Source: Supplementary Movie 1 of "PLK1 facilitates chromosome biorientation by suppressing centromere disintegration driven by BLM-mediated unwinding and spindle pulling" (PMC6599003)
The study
The authors block the activity of Polo-like kinase 1 (PLK1) in cultured human cells, mainly with the small-molecule inhibitor BI2536, and study how chromosomes and centromeres behave during mitosis.

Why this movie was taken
It is part of the basic live description of mitosis under PLK1 inhibition. The cells are RPE1 (hTERT-immortalised, human). They were arrested at G1/S with a single thymidine block and released; inhibitor was added 5 h after release and filming began about 8 h after release. DNA is stained with SiR-DNA and shown in grey, so only nuclei and chromosomes are visible. It is a single widefield fluorescence view. The printed clock appears to be h:min, from 00:00 to 07:40, which over 47 frames means about 10 min per frame (the related figure states 5 min). No scale bar is visible. The file's caption does not name the treatment; BI2536 is inferred from where the text cites the movie.

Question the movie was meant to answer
How are chromosomes arranged over time in cells that enter mitosis without PLK1 activity, and how far does mitosis proceed?

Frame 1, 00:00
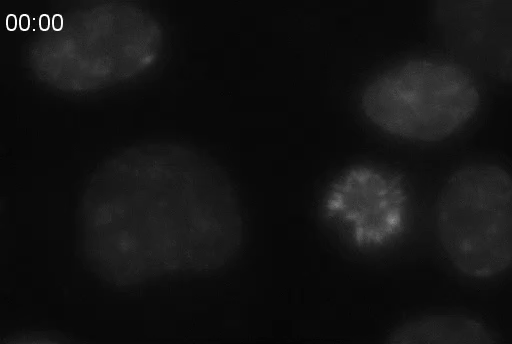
These RPE1 cells were released from a G1/S block about 8 h ago and have been in inhibitor for about 3 h, so many should be nearing mitosis. Normally, PLK1 helps centrosomes mature and separate into two spindle poles, and helps stabilise kinetochore–microtubule attachments. Paired chromosomes then line up on a metaphase plate, which satisfies the spindle checkpoint and lets the sister chromatids part. The movie asks how far chromosomes get along this path without PLK1 activity, using DNA alone as the readout; poles, microtubules and kinetochores must be inferred.

Most cells here are still in interphase, with their DNA spread through smooth-edged nuclei. The largest, faintest nucleus may be flatter or carry more DNA, but dye intensity in a widefield view cannot settle that. One cell has already entered mitosis: its chromatin has compacted into bright, separate clumps, forming a rosette with a dimmer centre and a gap on one side. Two arrays could look like this. A bipolar prometaphase ring or early plate seen end-on has a hollow centre, and so do chromosomes arrayed around one unseparated pole, which other work reports in cells lacking PLK1 function (PMC6816413). One view of DNA cannot separate them, so the test is whether this cell goes on to form a plate and divide.

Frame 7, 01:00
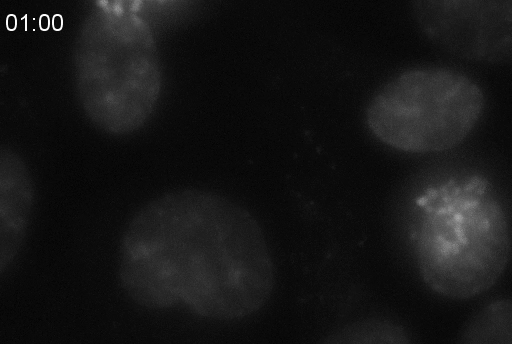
The mitotic cell briefly gathers much of its DNA onto a plate, then loses that order without dividing. By 00:20 its rosette has become a narrow bar, with chromosomes stranded on both sides. A bar flanked on two sides favours two poles, and the ring was probably an early plate seen near end-on. From 00:30 the bar loosens and tilts, and by 01:00 the chromosomes form an irregular cluster. Spindle rotation could blur the plate's outline, and a neighbouring interphase nucleus overlaps it, but the chromosomes also look more dispersed.

Without PLK1, attachments probably form but fail to hold chromosomes under balanced pull; weakened kinetochores, centromeres or spindle poles could each explain this. No sister sets part, which fits an unsatisfied spindle checkpoint, though neither checkpoint nor attachments are labelled.

A second cell's condensed chromosomes come into view at the upper edge from 00:40; the other nuclei remain in interphase.

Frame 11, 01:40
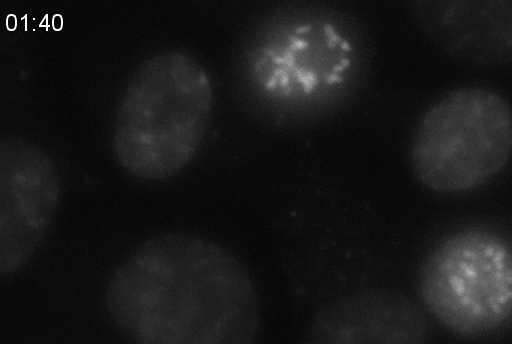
Both mitotic cells are now held in a prometaphase-like state: their chromosomes keep moving but never settle into a stable plate. In the first cell, the cluster spreads at 01:10, forms a ring with a hollow centre at 01:20, and breaks into scattered clumps by 01:30 that persist at 01:40. The second cell, now fully in view, goes from a compact cluster at 01:20 to a mass on one side with a broken arc of separate chromosomes around a clear space.

The first cell's returning ring could be a disordered bipolar array turning in view; chromosomes gathered around one pole would look similar. Constant rearrangement suggests microtubules still move chromosomes, but cannot hold them in a balanced position.

The first cell has been condensed for at least 100 minutes, whereas unperturbed RPE1 cells take about 29 minutes from nuclear envelope breakdown to anaphase (PMC3149067). With no sister masses separating, sustained checkpoint signalling is the likeliest brake. The other visible nuclei remain in interphase.

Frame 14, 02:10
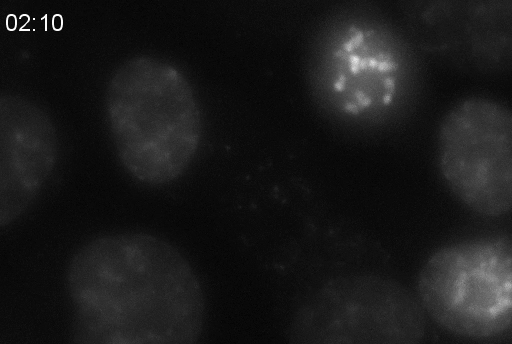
Both mitotic cells remain trapped in prometaphase, and their chromosomes keep switching arrangement. In the upper cell, they draw into a compact, nearly closed ring at 01:50, scatter into clumps by 02:00, then by 02:10 form a short row, with others arcing around a clear space on one side and a clump on the other. The row is probably a partial plate, although a ring seen partly edge-on is possible. The clear space may mark a spindle pole, with chromosomes held around it instead of moving to the equator.

The first cell, overlapped by the interphase nucleus, passes from clumps back to a hollow ring by 02:10. Rings alone do not tell one pole from two, since a bipolar array seen end-on is also hollow; the upper cell's row with chromosomes on both sides fits two poles better.

Rearrangement within 10 minutes suggests microtubules still pull on chromosomes without holding them stably. The cells have now been condensed for at least 130 and 90 minutes, with no anaphase or decondensation, so the probable checkpoint arrest is holding. No other nucleus has visibly entered mitosis.

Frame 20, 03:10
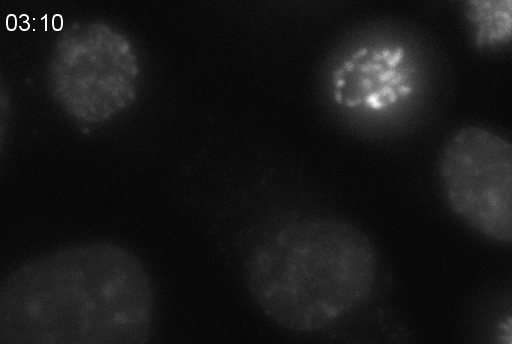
PLK1-inhibited cells are still entering mitosis. The upper-left nucleus rounds up and shrinks in outline, and by 03:10 its chromatin is granular, fitting prophase condensation. A nucleus in the upper-right corner condenses from about 02:40 into a chromosome cluster. At the lower right, a broad rosette replaces the smooth nucleus by 02:30, so that nucleus has probably entered mitosis too. Its overlap with the first mitotic cell, and drift out of view, make their identities and the first cell's fate uncertain. The inhibitor evidently allows condensation here, with its clearest effect coming later.

The upper cell, condensed for at least 150 minutes, still cannot hold a plate. Its chromosomes form branched rows, scatter into short separate bodies by 02:40, gather partly around a bright centre by 03:00, then form a mass with an arc around a clear space. This repeated loss of order fits unstable attachments under continuing spindle forces. No coordinated anaphase appears, but the DNA signal cannot show whether individual sisters or centromeres have separated.

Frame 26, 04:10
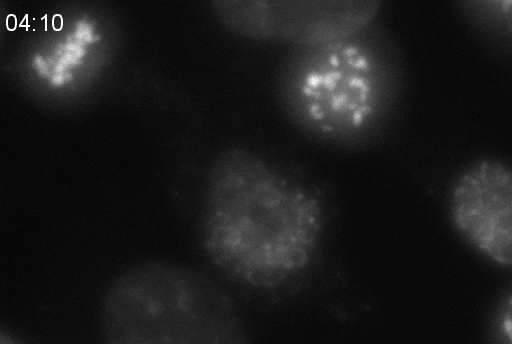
A newly dividing cell shows that chromosomes can gather without PLK1 but not stay gathered. The upper-left cell confirms its prophase start, reaching a prometaphase ring by 03:20 and a narrow bar by 03:30. At 03:40 it is an open ring, which could be the same plate turned end-on, but by 03:50 a row of chromosomes lies clearly off the bar, and by 04:10 the bar is ragged with a side arm. A straight bar this early favours two poles here, weakening a purely monopolar reading. Early alignment followed by loss suggests that holding chromosomes under spindle pull is the weak step, whether kinetochores, centromeres or poles give way.

The older upper cell, condensed for at least 210 minutes, shows two rough rows at 03:20, but this is not lasting anaphase: its chromosomes mix again, then scatter as stubby clumps, perhaps from prolonged condensation. Checkpoint arrest probably persists. The right-edge nucleus turns granular, probably entering prophase; the central one does too, though nuclear overlap complicates it.

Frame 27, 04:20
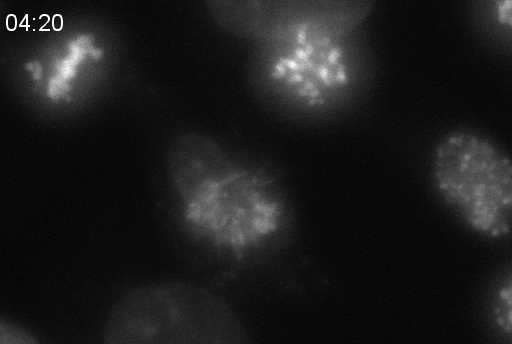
The central cell goes from prophase into early prometaphase, another sign that chromosome condensation and mitotic entry proceed without PLK1. Its granular nucleus loses its rounded border, and thin chromosome arms now splay outward from a looser mass. The nuclear envelope has probably just broken down, giving microtubules access to the chromosomes. The smooth, faint nucleus beside it still looks interphase, which clarifies the overlap noted before. The right-edge nucleus shows sharper chromatin granules inside an intact oval outline, supporting prophase.

In the upper-left cell, the bar narrows again while the side arm becomes a separate cluster well off one face. Most chromosomes therefore still find a common plane, but a few are lost from it, probably toward a pole, through weak or one-sided attachment. A cluster on one side only is not anaphase.

The older upper cell remains condensed after at least 220 minutes, its clumps drawn closer but still without a plate, so the probable checkpoint arrest continues.

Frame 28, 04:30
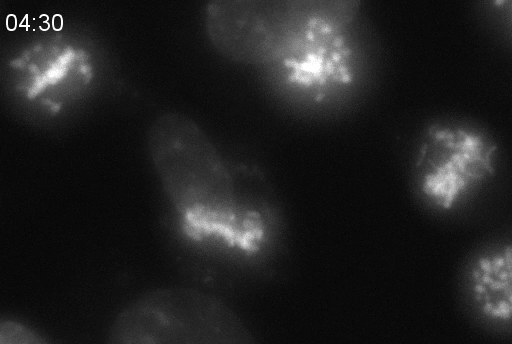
Two newly entered cells gather their chromosomes within about 10 minutes, so early congression still works quickly without PLK1. The central cell's splayed mass has drawn into a ragged band, and the right-hand cell has gone from a granular, intact nucleus to a rough diagonal band with thin, rod-like chromosomes off both sides, so its nuclear envelope has probably broken down. Microtubules are evidently capturing and moving chromosomes, though a ring seen edge-on could also look like a band.

The upper-left cell, about 70 minutes past its first ring, shows the next stage: a core bar remains, but chromosomes now lie in arcs on both sides, not just one as before. This strengthens the case for two poles, with chromosomes probably slipping from the equator toward each. The persistent bar and scattered flanking pieces do not look like anaphase.

The older upper cell's chromosomes draw into a denser clump with a looser arc, still condensed after at least 230 minutes.

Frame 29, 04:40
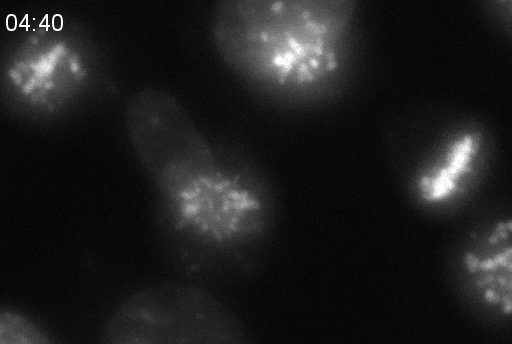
The right-hand cell has gathered nearly all its chromosomes onto a compact plate within about 20 minutes of its last intact-looking nucleus. The rods that lay off both sides at 04:30 are mostly drawn in, leaving a dense, straight bar with a small bulge at one end. This is the clearest sign yet that chromosomes can be captured and brought to a common plane without PLK1 activity, probably between two poles. Whether the plate lasts is the real test.

The central cell's band becomes an open rosette with arms pointing outward. The rosette is about as wide as the band was long, so a ring or early plate has probably turned face-on; a monopolar array remains possible.

The upper-left cell keeps a core bar with chromosomes stranded on both sides. The older upper cell's dense clump loosens into stubby pieces again after at least 240 minutes, and at the right edge another mitotic cell shows a row with scattered clumps. None shows anaphase, consistent with continued checkpoint arrest.

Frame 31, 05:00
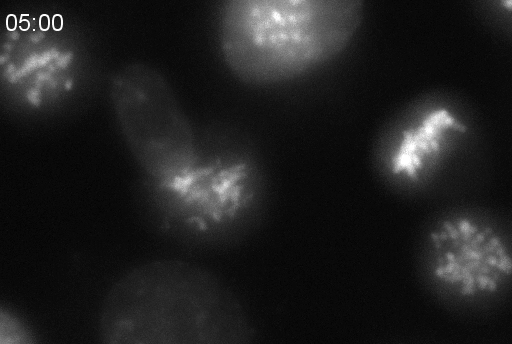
The right-hand cell completes a metaphase-like plate and then starts to lose it, the clearest such sequence so far. At 04:50 its bulge is gone and the chromosomes form one tight, straight bar; by 05:00 the bar is bent and ragged, with chromosomes or arms splaying from both ends. Plate tilting could add some width but would not easily produce the hooked end. There are no two sister masses, so this is not a recognisable anaphase. Congression evidently succeeds without PLK1, and the arrangement weakens within 10 minutes of looking complete, probably because kinetochores, centromeres or poles yield under bipolar pull. Ordinary cohesion fatigue usually takes longer.

The central cell stays a rosette, then breaks into two uneven clumps with loose arms between them, never reaching a comparable plate. The upper-left cell keeps its core bar with stranded chromosomes, about 100 minutes after its first ring. The lower right-edge cell loses its row and becomes a round field of separate chromosomes. The older upper cell remains condensed after at least 260 minutes, so the probable checkpoint arrest persists.

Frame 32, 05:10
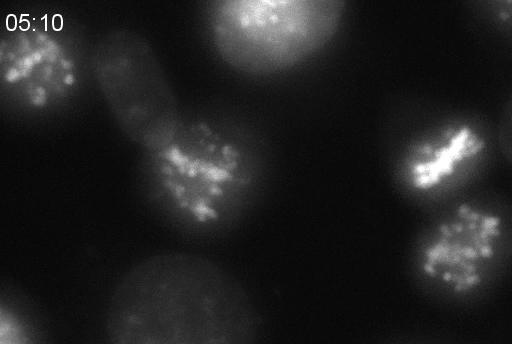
The right-hand cell keeps most of its chromosomes on the equator but does not regain the tight plate of 04:50. The bar is dense again along its middle, yet it remains nearly a fifth wider than at 04:50 and still bends, with one end forked and fainter chromosomes now lying off both faces. Forces still hold most chromosomes in one plane, probably between two poles, while a few slip or are no longer secured. A slight tilt could widen the bar, but would not place separate chromosomes beyond it. There is no paired, widening gap along the bar, so this is not anaphase.

The central cell's two clumps rearrange into a row across the cell, with small chromosomes on both sides and a larger cluster well off one face. About 50 minutes after its probable envelope breakdown, it resembles the upper-left cell: partial alignment with stranded chromosomes, weakening the monopolar option here.

The upper-left bar is more fragmented, and the lower right-edge cell regroups into clumps around clear spaces. Both stay condensed, consistent with continued checkpoint arrest.

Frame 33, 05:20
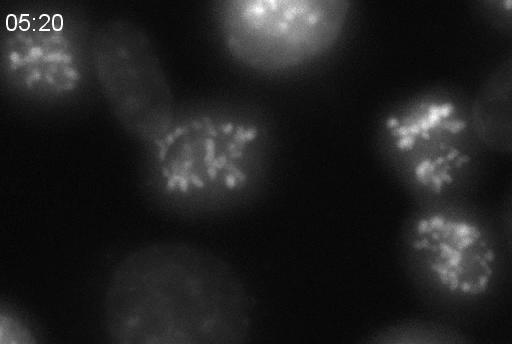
The right-hand cell's plate breaks up: within 10 minutes, a sizeable group of chromosomes, carrying roughly a fifth to a quarter of the DNA signal, has left the equator and sits as a separate, ragged cluster off one face. The bar that remains is dimmer and looser, with single pieces standing off it, as expected if DNA has moved out of it; a tilted plate would not open this gap. Its compact plate therefore held for only about 30 minutes. Anaphase would usually give two similar masses moving apart, whereas this split is unequal and a bar persists. Probably many chromosomes gave way together under spindle pull and moved toward one pole, though DNA alone cannot show whether they left as pairs, as single sisters or as broken-off arms.

The central cell's row across the cell is gone. A short bar now stands at roughly right angles to it, with rods curving around a clear space on one side and clumps on the other, so some chromosomes probably stay at an equator that has turned while others gather toward two poles. The upper-left and lower right-edge cells merely reshuffle, still condensed, so the probable checkpoint arrest continues.

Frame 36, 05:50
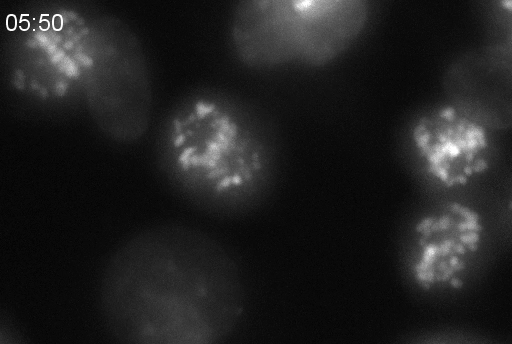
The right-hand cell's plate loss is lasting, but its two chromosome groups do not stay apart. Within 10 minutes the stray cluster rejoins the mass as an arc around a clear space, and by 05:50 a bent, thick band has clear spaces and chromosomes on both sides. This rules out the 05:20 split as the start of a lasting segregation; the cluster was probably pulled toward a pole and redistributed around it, though spindle rotation may have exaggerated the change.

The central cell also goes from scattered rods to uneven clumps, then to a band with an arc on one side and stray chromosomes on the other. The upper-left cell, about 150 minutes after its first ring, sharpens a bar again with a group stranded well off one face. So even long-arrested cells keep some force toward the equator while other chromosomes sit off it, probably near poles.

The lower right-edge cell reshuffles too. None of these four decondenses or divides, consistent with continued checkpoint arrest.

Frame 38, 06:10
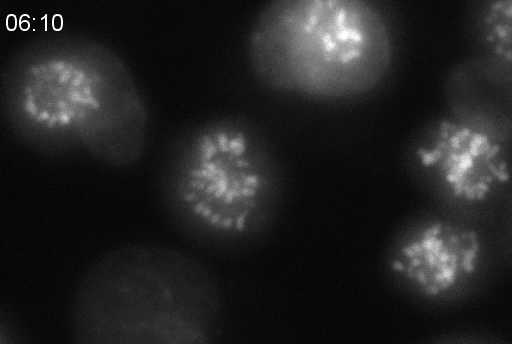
The central cell comes closest yet to looking like anaphase, then reverses. By 06:00 its band has dispersed into two well-separated groups, each split into clumps around a clear space, with only faint pieces between them. By 06:10 a short central row has returned, flanked by arcs. True anaphase is normally irreversible, and no daughter nuclei form here, so chromosomes probably slipped toward two poles and were then partly drawn back. The row now lies across a different axis, so spindle rotation probably contributes. Two opposed groups strengthen the bipolar reading, but whether any sisters separated remains unclear.

The upper-left cell's bar opens into a rosette and then a hollow ring, consistent with spindle turning, although its stranded group is no longer distinct. The right-hand cell gathers a thick mass with stragglers on both sides, while its lower neighbour scatters, then regroups with a separate arc. The older upper cell, which had slipped mostly beyond the upper edge, returns over its interphase neighbour with chromosomes still condensed. If it is the same cell, as its unbroken glow at the edge suggests, it has been in mitosis for about 330 minutes. The probable checkpoint arrest persists, with chromosome movement still vigorous.

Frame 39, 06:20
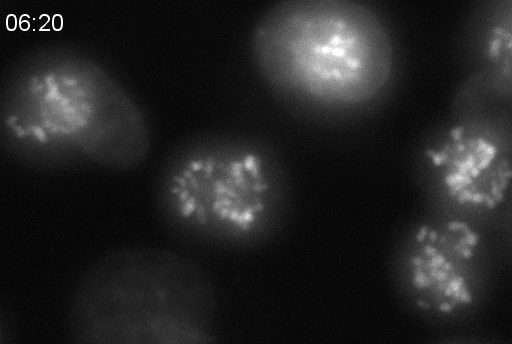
The arrested cells are settling on a common arrangement: a loose equatorial row with chromosomes arced around clear spaces beside it. The central cell's row and flanking arcs are still recognisable but turned by roughly a quarter, with a wide clear space now separating one arc from the row. Spindle rotation probably explains much of this change, with some chromosome movement added. The right-hand cell likewise has a thick bar with an arc around a clear space on one face and stragglers on the other, and its lower neighbour forms a diagonal band with outlying groups on both sides.

The upper-left cell's ring gives way to a denser mass, and a separate group reappears well off one side. That group was probably hidden along the line of sight at 06:10, so the ring is better read as a turned bipolar array than a monopolar one.

About 180 minutes after its first ring, this cell remains condensed. No cell shows anaphase, consistent with continued checkpoint arrest.

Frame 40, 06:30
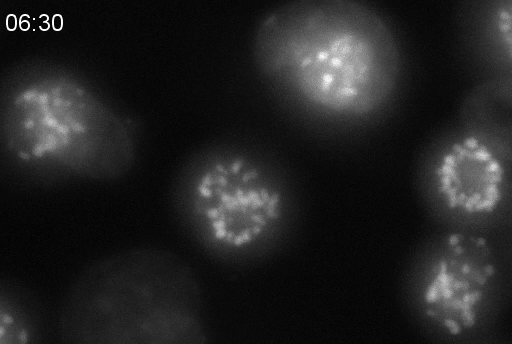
The central cell now shows the shared arrangement most clearly: a row of chromosomes runs across it, one arc closes around a clear space on one face, and a looser set of separate chromosomes curves over the other. Such a two-sided layout is best explained by a bipolar spindle whose equator still holds some DNA while the rest rings each pole. In other work on PLK1-inactive cells, this 'figure 8-like' pattern follows collapse of a bipolar metaphase, when the spindle pulls weakened centromeres apart and chromosome arms separate (PMC6816413). One-sided attachment of whole chromosomes could give a similar DNA pattern. The cell remains condensed about 130 minutes after probable envelope breakdown.

The right-hand cell goes from a thick bar with an arc to a nearly complete hollow ring. Its earlier straight plate favours a bipolar spindle turned end-on, with off-plate chromosomes blurred above or below focus, but collapse around a single pole cannot be excluded from DNA alone.

The lower neighbour keeps a dense row with pieces scattered mainly off one face, and the upper-left cell's stranded group is no longer distinct from its branched mass. Condensed chromosomes also come into view at the lower left. No anaphase appears, so the probable checkpoint arrest continues.

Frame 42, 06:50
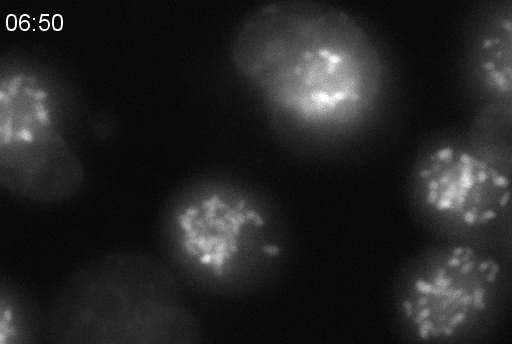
The right-hand cell shows that its hollow ring was probably a bipolar array seen near end-on. The ring closes into a tight rosette by 06:40, and by 06:50 a thick bar has reappeared, with separate chromosomes on one face and an arc around a clear space on the other. A collapse around one pole would not easily restore this two-sided layout within 20 minutes, so the monopolar alternative weakens.

The central cell does the opposite. Its row and two arcs first spread slightly apart, then give way to a meshed mass with one hooked arm and a lone chromosome well off it. Spindle turning could stack the groups along the line of sight, but chromosomes were probably also redistributed. It remains condensed about 150 minutes after probable envelope breakdown.

The lower neighbour's row loosens into scattered pieces, and the upper cell's clumps gather and then part into two uneven groups, which is not a recognisable anaphase. Neither decondenses, consistent with continued checkpoint arrest.

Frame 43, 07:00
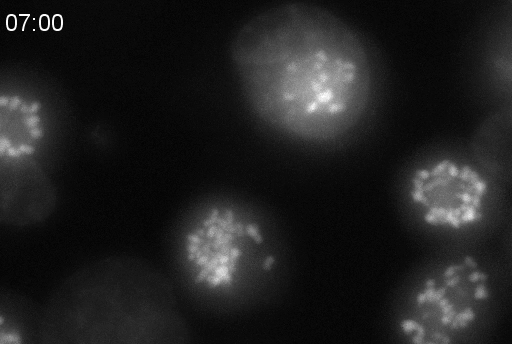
The right-hand cell swings back to a hollow ring within 10 minutes, its third change between bar and ring since 06:20. The ring is roughly as wide as the bar was long, and the stragglers and arc have vanished from its sides while a haze of DNA fills its centre. That fits a bipolar spindle turned toward end-on, with the pole-side chromosomes now above and below focus. A real redistribution around the spindle could add to it, and DNA alone cannot exclude one pole. The upper-left cell's mesh also opens into a ring, probably for the same reason.

The central cell gathers most chromosomes into a broad, dense band, but its hooked arm is now a separate piece beside the lone chromosome. Both sit off the same face, probably held toward one pole. The lower neighbour regains a row with arcs around clear spaces, and the upper cell's two groups scatter into clumps, so that split did not last. All stay condensed, consistent with continued checkpoint arrest.

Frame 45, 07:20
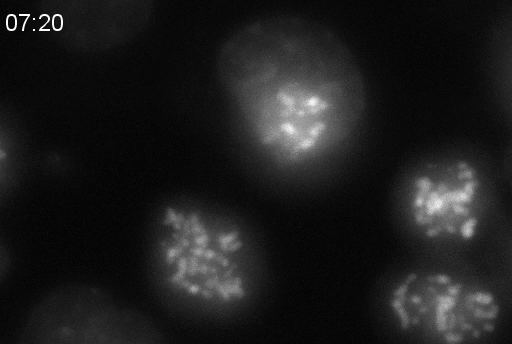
Pole-side chromosomes and an equatorial row now coexist in the lower neighbour, the plainest view yet of a plate that holds only part of the set. From a mesh with one clear space at 07:10, its chromosomes resolve by 07:20 into a central row, a thin outer arc on one side and a looser arc around a clear space on the other. This fits two poles, with much of the DNA gathered near each. Whole chromosomes pulled by one-sided attachments, or arms and sisters that have come apart at failing centromeres, would both look like this. Two arcs flanking a persistent row are not anaphase.

The right-hand cell's ring tightens, then becomes a thick bar with pieces off both faces, again favouring a turning bipolar spindle. The central cell's band hollows as its two stray pieces join into a chain; by 07:20 most chromosomes lie in a broad, loose field, probably through both rotation and loss of alignment. It remains condensed about 180 minutes after probable envelope breakdown. The upper cell's clumps only regroup, so the probable checkpoint arrest continues.

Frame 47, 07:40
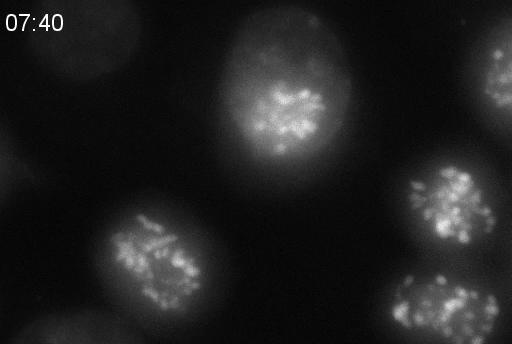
The central cell ends the movie with its chromosomes still moving but no lasting plate. Its loose field splits by 07:30 into separate short bodies, many around one clear space. By 07:40 longer rods and a dense group lie beside that space, so microtubules probably still reposition chromosomes around a pole while the spindle turns. Rods seen end-on could look like the short bodies, so these do not by themselves show separated sisters or arms. About 200 minutes after probable envelope breakdown, it remains condensed.

The right-hand cell holds a thick band with chromosomes off both faces, and its lower neighbour keeps a short row between two polar groups. The upper cell's ring closes into a mesh, probably about 420 minutes after its condensed chromosomes first appeared. At the right edge, a mitotic cell, probably the one seen there from 06:10 to 06:50, returns still condensed.

Without PLK1 activity, these cells enter mitosis and can briefly align chromosomes, but none followed here keeps a plate or shows recognisable anaphase. Persistent checkpoint signalling best fits the arrest. Plates that form first and then fail point to loss of hold under bipolar pull, through unstable attachments, ruptured centromeres, as other work reports (PMC6816413), or both; DNA alone cannot choose.

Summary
Microtubules normally capture chromosome pairs, pull sisters toward opposite poles and hold them on a plate until the spindle checkpoint permits anaphase. In these RPE1 cells, presumed to lack PLK1 activity, entry and early gathering worked but holding failed. Nuclei condensed asynchronously: one cell was mitotic at 00:00, another condensed by 00:40, and others entered between about 02:30 and 04:30. The clearest cell went from an intact-looking nucleus at 04:20 to a compact plate at 04:40 and a straight, tight bar at 04:50. The bar was bent and wider at 05:00, had not tightened again by 05:10, and at 05:20 lost roughly a fifth to a quarter of its DNA signal off one face. The group rejoined within 10 minutes, but a tight plate never returned. Older cells kept shifting between rows, rings and scattered clumps; later, rows flanked by arcs became common. One upper cell stayed condensed for at least 260 minutes and, if the cell returning from the upper edge is the same one, for about 420; the central cell did so for about 200. Unperturbed RPE1 cells take about 29 minutes from envelope breakdown to anaphase (PMC3149067). Continuing movement suggests an active spindle, and the long delay suggests persistent checkpoint signalling; neither is labelled.

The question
The movie answers this partly. Chromosome arrangement is clear: chromosomes condense, gather into a partial or nearly complete plate, then lose it and spread into arcs and clumps beside a residual row. The upper-left bar at 03:30 becoming ragged by 04:10, the right-hand plate loosening from 05:00 and breaking up at 05:20, and the lower neighbour's row with two arcs at 07:20 show this best. Mitosis reaches a metaphase-like stage at most; no followed cell shows recognisable anaphase or decondensation, although several leave view or overlap nuclei. The cause remains unresolved here, because attachments, centromeres, poles and sister separation are invisible, and no untreated control is shown. Other work describes two outcomes without PLK1 activity: destabilised attachments leave whole chromosomes misaligned, or a bipolar spindle pulls apart abnormally unwound centromeres, so the plate collapses into a 'figure 8-like' pattern (PMC6816413). The rows with two arcs resemble the second.

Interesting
First, the right-hand cell lost many chromosomes together, about 40 minutes after its plate first formed and within about an hour of its last intact-looking nucleus. Ordinary loss of cohesion is an unlikely sole cause: RPE1 cells held in mitosis by another route scattered only about 360 minutes after envelope breakdown (PMC3149067). Centromere failure or detachment at one pole could explain it. I am confident of the loss, not its cause. Imaging labelled centromeres and microtubules, with and without reduced spindle pulling, would help separate these.

Second, straight bars and two-sided arcs suggest two poles, although PLK1 inhibition often gives monopolar spindles. In a companion movie from the study, a cell with labelled poles shows two foci, a residual row and chromosomes curled around each pole, the layout inferred here. Inhibition may be incomplete, or poles may separate by another route. I am fairly sure of bipolarity in the right-hand and central cells. Labelling centrosomes across inhibitor doses, with a readout of PLK1 activity, would test this.

Third, the right-hand cell alternated between bar and ring between 06:20 and 07:20, suggesting a tumbling spindle. Spindles also rotate after chromosomes scatter in other prolonged arrests (PMC3149067), so rotation may follow loss of the plate rather than a specific PLK1 defect, though poor cortical anchoring is possible. I am moderately sure of rotation, since chromosome redistribution could contribute. Three-dimensional imaging of poles and cortical NuMA or dynein, compared with cells arrested another way, would show which.

